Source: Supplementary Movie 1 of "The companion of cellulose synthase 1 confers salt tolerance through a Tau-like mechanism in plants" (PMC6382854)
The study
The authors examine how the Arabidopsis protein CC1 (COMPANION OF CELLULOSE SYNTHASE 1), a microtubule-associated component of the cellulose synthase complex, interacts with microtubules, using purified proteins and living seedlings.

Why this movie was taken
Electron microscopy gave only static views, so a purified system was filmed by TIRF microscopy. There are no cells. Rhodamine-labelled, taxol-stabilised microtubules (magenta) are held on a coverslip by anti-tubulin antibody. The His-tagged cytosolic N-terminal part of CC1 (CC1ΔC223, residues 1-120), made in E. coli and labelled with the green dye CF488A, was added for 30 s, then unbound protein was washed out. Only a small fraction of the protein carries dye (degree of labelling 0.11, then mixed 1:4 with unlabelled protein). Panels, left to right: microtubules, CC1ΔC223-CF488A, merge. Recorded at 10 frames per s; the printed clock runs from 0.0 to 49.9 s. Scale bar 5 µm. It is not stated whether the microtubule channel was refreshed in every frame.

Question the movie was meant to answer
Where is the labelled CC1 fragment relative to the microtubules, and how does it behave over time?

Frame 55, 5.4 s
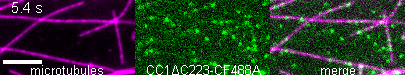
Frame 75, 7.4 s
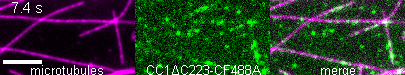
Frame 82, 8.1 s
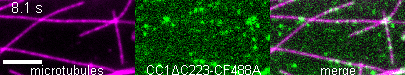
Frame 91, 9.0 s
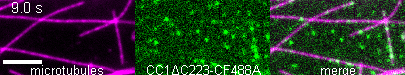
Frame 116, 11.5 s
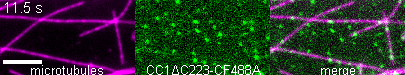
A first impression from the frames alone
The isolated CC1 N-terminal fragment slides both ways along the lattice, with reversals while bound. Seen: spots move 1-3 µm along a filament, turn and come back, and two patches on the oblique filament move in opposite directions. Off-filament spots hold their positions. Established: no motor or nucleotide-driven machinery is described in this assay, and tau-like disordered proteins can diffuse on microtubules. Inference: CC1 residues 1-120 alone give a weak, multi-contact grip that allows one-dimensional thermal diffusion. In the cell this could let a cellulose synthase complex stay coupled to a microtubule while it is pushed along by synthesis.

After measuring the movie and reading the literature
Plant protein fragment wanders along microtubules, as published
Some fluorescent spots of a plant protein fragment wander back and forth along purified microtubules with no motor described, which the source paper itself reports, plots and measures.

The first reader saw green spots of the CC1 N-terminal fragment slide both ways along microtubules and turn around. That is real for a minority of spots, and it is what the movie was published to show.

No other salt, density or mutant version of this assay was available, so the cause of the motion was not tested directly. Depending on threshold, 11-20 of 125-142 tracks on filaments wandered more than 1 µm, on 5-6 of 7 filament stretches. Shuffling the frames left 0-1. Lines beside the filaments gave 2; by position, one lay on a neighbouring filament and one was a linking error.

The cleanest case is alone on the steep microtubule at 29.6-32.1 s: about 1.3 µm one way and 1 µm back, better than any of 500 shuffles. Five of six chosen windows passed that test. The one that failed is the reader's other 'clearest' case, at 41-43 s; re-tested, it looks like two runs and may be two molecules. The longest excursion was 2.1 µm, so the claimed 3 µm was not confirmed.

Net displacement was indistinguishable from zero, and static spots stayed flat while mobile ones spread. Reversals occurred about as often as in simulated random walks. The diffusion constant, 0.09-0.15 µm²/s, depends on threshold and sits above the published 0.076; selecting far-moving tracks explains part of that. Two results lean the other way: steps are somewhat more persistent than simulated (0.28-0.38 against about 0.2), and the steep filament's three mobile tracks all end on the same side. Both rest on few tracks, and other filaments carry tracks in both directions.

Thermal one-dimensional diffusion is the best explanation. Chance landings, a contaminating motor and stage drift fit poorly. Whether a spot is one molecule or a small oligomer is unsettled. The microtubule panel is a still image. A mixture of fast and slow movers was tested and is not supported: the spread matches a single diffusion constant.

A multi-contact grip rests on the paper's NMR, and slipping coupling in the cell is inference; neither is seen here. Movie 2 does not test them.

The paper says the fragment 'diffused bidirectionally', shows this field and the oblique filament's kymograph in Fig. 2d, plots the mean squared displacement of 50 molecules in Supplementary Fig. 3f and compares it with Tau, whose static and diffusive states are described elsewhere. My controls support a published result and add no new biology.

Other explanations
1. Chance linking of separate landings: about 3% as the cause of the whole effect, but about even for steep 41-43 s (my judgement). For: crowded, crossing spots; that window does not clearly beat shuffles. Against: shuffled frames give 0-1 long tracks against 11-20.
2. Directed motion by a contaminating motor: about 2%. For: slightly high step correlation; steep tracks 3 of 3 positive. Against: plus and minus tracks on the same filament (oblique 3:2, right horizontal 2:2, lower 1:4 at threshold 2.5), overall 9:11.
3. Stage drift or localisation error: below 1%. Drift at most 0.2 px; static tracks plateau.
4. Small oligomers sliding rather than single molecules: not excluded; brightness was not calibrated.
5. Microtubule movement: not directly testable because the red image is a still; opposite motion on one filament argues against it.

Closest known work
PMC6382854 (source, opened): same movie, observation and explanation. Nothing biological is left as new; only my drift, shuffle, stuck-spot and simulation checks are added. PMC9589210 (opened, selected passages): Tau at low concentration on stabilised microtubules exchanges between static and diffusive bound states; same kind of behaviour, different protein. PMC13622584 (abstract opening only): condensation of the CC1 N-terminal domain; no lattice diffusion in the part seen. PMC4141329 (opening only): review of plant microtubule proteins. The Tau diffusion constants are quoted from the source paper's reference 10, which was not opened.

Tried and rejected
First tracker too strict: 2 mobile tracks, missed the visible V; its negative was not counted. Off-filament path scores: contaminated by stuck spots (side-window maxima exceed several on-filament scores), so not used as a test. Persistent motion: alpha explained by selection, step correlation only partly. Mixed mobility: spread equals a single-D simulation. Steep 41-43 s as one continuous reversing molecule: not established after re-testing. Stage drift: too small. Movie 2: different assay.

